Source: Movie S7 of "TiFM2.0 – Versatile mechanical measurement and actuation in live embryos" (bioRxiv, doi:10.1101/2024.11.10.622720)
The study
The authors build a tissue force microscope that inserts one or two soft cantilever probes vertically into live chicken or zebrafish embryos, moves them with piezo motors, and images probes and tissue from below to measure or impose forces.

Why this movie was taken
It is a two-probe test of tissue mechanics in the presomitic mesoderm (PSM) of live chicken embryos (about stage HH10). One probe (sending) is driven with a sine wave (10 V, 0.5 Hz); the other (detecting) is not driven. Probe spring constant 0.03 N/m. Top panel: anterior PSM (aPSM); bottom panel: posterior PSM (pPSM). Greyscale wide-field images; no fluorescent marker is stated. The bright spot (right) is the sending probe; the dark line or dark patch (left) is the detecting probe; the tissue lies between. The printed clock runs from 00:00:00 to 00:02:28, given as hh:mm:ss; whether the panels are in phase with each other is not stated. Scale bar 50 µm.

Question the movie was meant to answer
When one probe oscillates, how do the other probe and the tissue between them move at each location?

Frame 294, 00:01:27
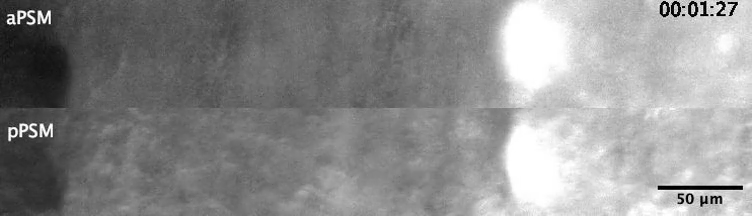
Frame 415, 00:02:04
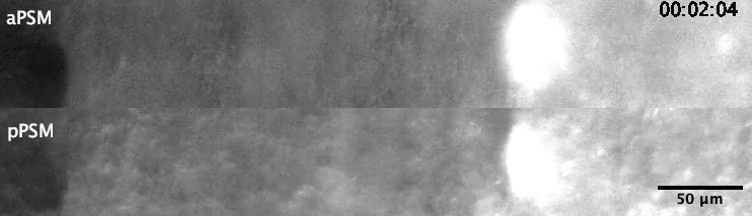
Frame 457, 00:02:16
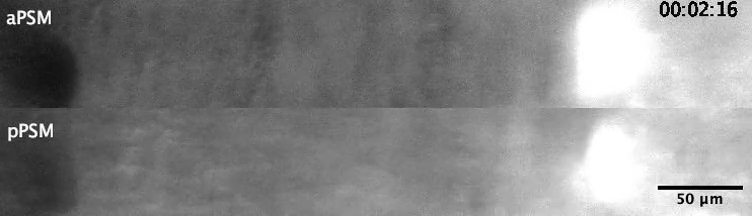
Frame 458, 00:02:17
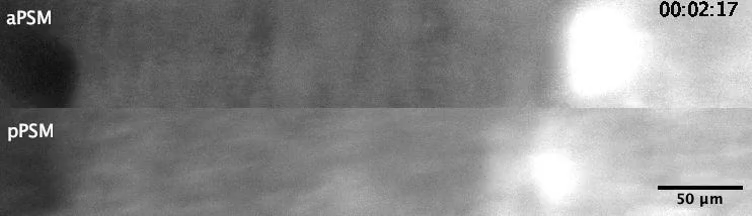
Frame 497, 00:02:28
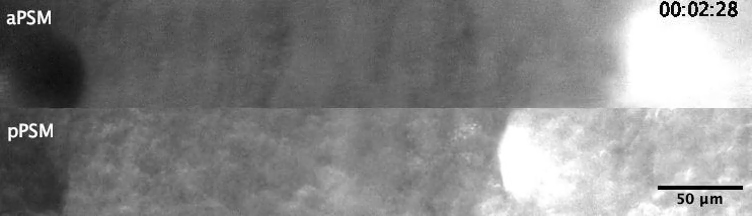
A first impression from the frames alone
Unplanned step release of the posterior tissue, followed by a slow recovery tail. Seen: the posterior driven probe jumps about 30 µm back in one frame while the anterior probe continues smoothly. No tear is visible afterwards. The tissue then creeps its last 3-5 µm home, fast then slow, while the probe edge creeps about 3 µm the same way. Inference: the drive probably stopped, which accidentally gives a step-recovery test. A tail of about a tenth of the stretch would fit a small viscous part, with a real half-time near 0.3 s if the clock runs about ninefold slow. Actuator settling may cause some or all of it.

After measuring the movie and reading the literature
Stretched embryo tissue springs back, then creeps
In one release in one chick embryo, tissue pulled by a probe sprang back about 90% of the way within about seven frames and crept a further 2-3 µm over the next thirty; the creep is larger than simple following of the probe would give, but its cause is untested.

The posterior tissue springs back and then creeps, in one release in one embryo. No drive log, medium-only stop or second release is available, so the cause is untested.

In the pPSM panel the driven probe is mid-way through its return when, at frames 457-459, it snaps back while the anterior panel oscillates on undisturbed. From frame 456 it travels 50 µm. The next frames are blurred, so I measured from frame 464. By then tissue has recovered about 90%; the remaining 1.9-3.0 µm decays with a half-time of nine frames at 12 of 12 landmarks. Injected shifts are recovered exactly.

The first reader's refutation was that all landmarks follow the probe edge in fixed proportion. They do not: the decay is 2.2-2.8 times the elastic expectation at 12 of 12 landmarks. The tip is 3.7% from its final position, tissue 9-12%, and three patches beyond the tip have still more left. During oscillation, 5 of 5 pPSM landmarks lag the driven probe in 6 of 6 cycles. Actuator settling with elastic tissue is therefore not the whole story, although the probe edge creeps too, and the paper's air control creeps after its largest step.

The viscous reading fails one test. Kernels fitted to the cycles predict roughly the right amount of decay but the wrong level: tissue stays 4-8 px to the right of prediction at 12 of 12 landmarks. Tissue was farther left at frame 1, and at an ordinary trough, than at the end. So "home" is not shown, and a 2-3 µm shift between tissue and probe remained after the snap. A whole-sheet jolt, substrate drag, small slip, or non-linear or very slow recovery could each cause this; the movie cannot separate them. I put tissue or embryo viscoelasticity as the main source of the decaying part at 0.6, and local PSM rheology at 0.25.

A half-time of 0.3 s assumes a 2 s period; Fig 7H's axis implies 3.0 s, giving about 0.46 s.

"Unplanned" is unsupported: Fig 7H plots a posterior stop and an anterior start. Fig 2 already reports recovery of this tissue at 1-5 s and 20-50 s, and zebrafish PSM relaxes at 1.6 s. No other movie opened has a comparable release.

This is a real but ordinary recovery of incompletely known cause. The better lead is the larger lag in aPSM (9-12 degrees) than in pPSM, a phase measure not found in the paper for this tissue.

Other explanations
1) Actuator creep with purely elastic tissue: predicts fixed proportion to the edge; 0 of 12 landmarks fit. Rejected as sole cause unless the tip-tissue relation itself changed; contribution likely, since the edge creeps about 2 µm and air-control Fig 1E shows creep at large steps. About 0.1 as main cause. 2) Whole-sheet shift, substrate drag, or a jolt or probe-tissue slip at the snap: fits the uniform tail, its extension beyond the probes, and the leftover offset in 12 of 12 landmarks; a pure rigid shift is excluded by the 3.3-5.1 px gradient. As likely as local tissue rheology or more; not separable here. 3) Blur, codec, brightness: blurred frames excluded, threshold and half-panel checks agree; about 0.03. 4) Splice: no near-duplicate frames, aPSM continuous; rejected. 5) Gross tear: not seen; tissue pattern matches between frames 414 and 497 with scores 0.90-0.96 at 12 of 12 landmarks; a slip of 2-3 µm is not excluded. 6) Ringing in frames 458-463: unresolved.

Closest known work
Nearest: the source preprint itself (opened), Fig 2: recovery of the same tissue, fast 1-5 s plus slow 20-50 s; differs in 5-min hold, about 100% strain and probe removal. Nearest independent paper: PMC9812792 (opened): zebrafish PSM droplets, relaxation times about 1.6 s and 25 s with an elastic branch; differs in species and local method. PMC11466625 (opened): chick axis recoil after pulling or compression, fitted by stress relaxation; larger and slower. PMC3011006 (opened): Xenopus tissue with power-law creep compliance, including release. PMC10259510 (opened): TiFM1.0; no such recovery in the passages read. Left as new: only one sub-second instance (half-time 0.3-0.5 s, one event) and a within-movie lag comparison.

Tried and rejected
Tracking against trough frame 414 lost lock after release at x=140 and x=230-465; tail re-measured backward from frame 497. The kernel predictions of a check used those tracks and are superseded by a check, where the drop is roughly matched but the absolute level fails at 12 of 12. My first report said the air control is flat; Fig 1E shows late creep, so that support is withdrawn. x=650 tissue in a check was contaminated by the scale bar; redone above it. Six of 13 aPSM landmarks (x=170, 200, 380, 410, 440, 465) lost lock and were dropped. Detecting-probe phase leads the sender by 11 (edge) and 8 deg (template), opposite to a simple delay; brightness change could cause it, so unexplained. Exponential and logarithmic decays fit about equally. Probe and tissue decay shapes are similar, which also fits a shared actuator cause.

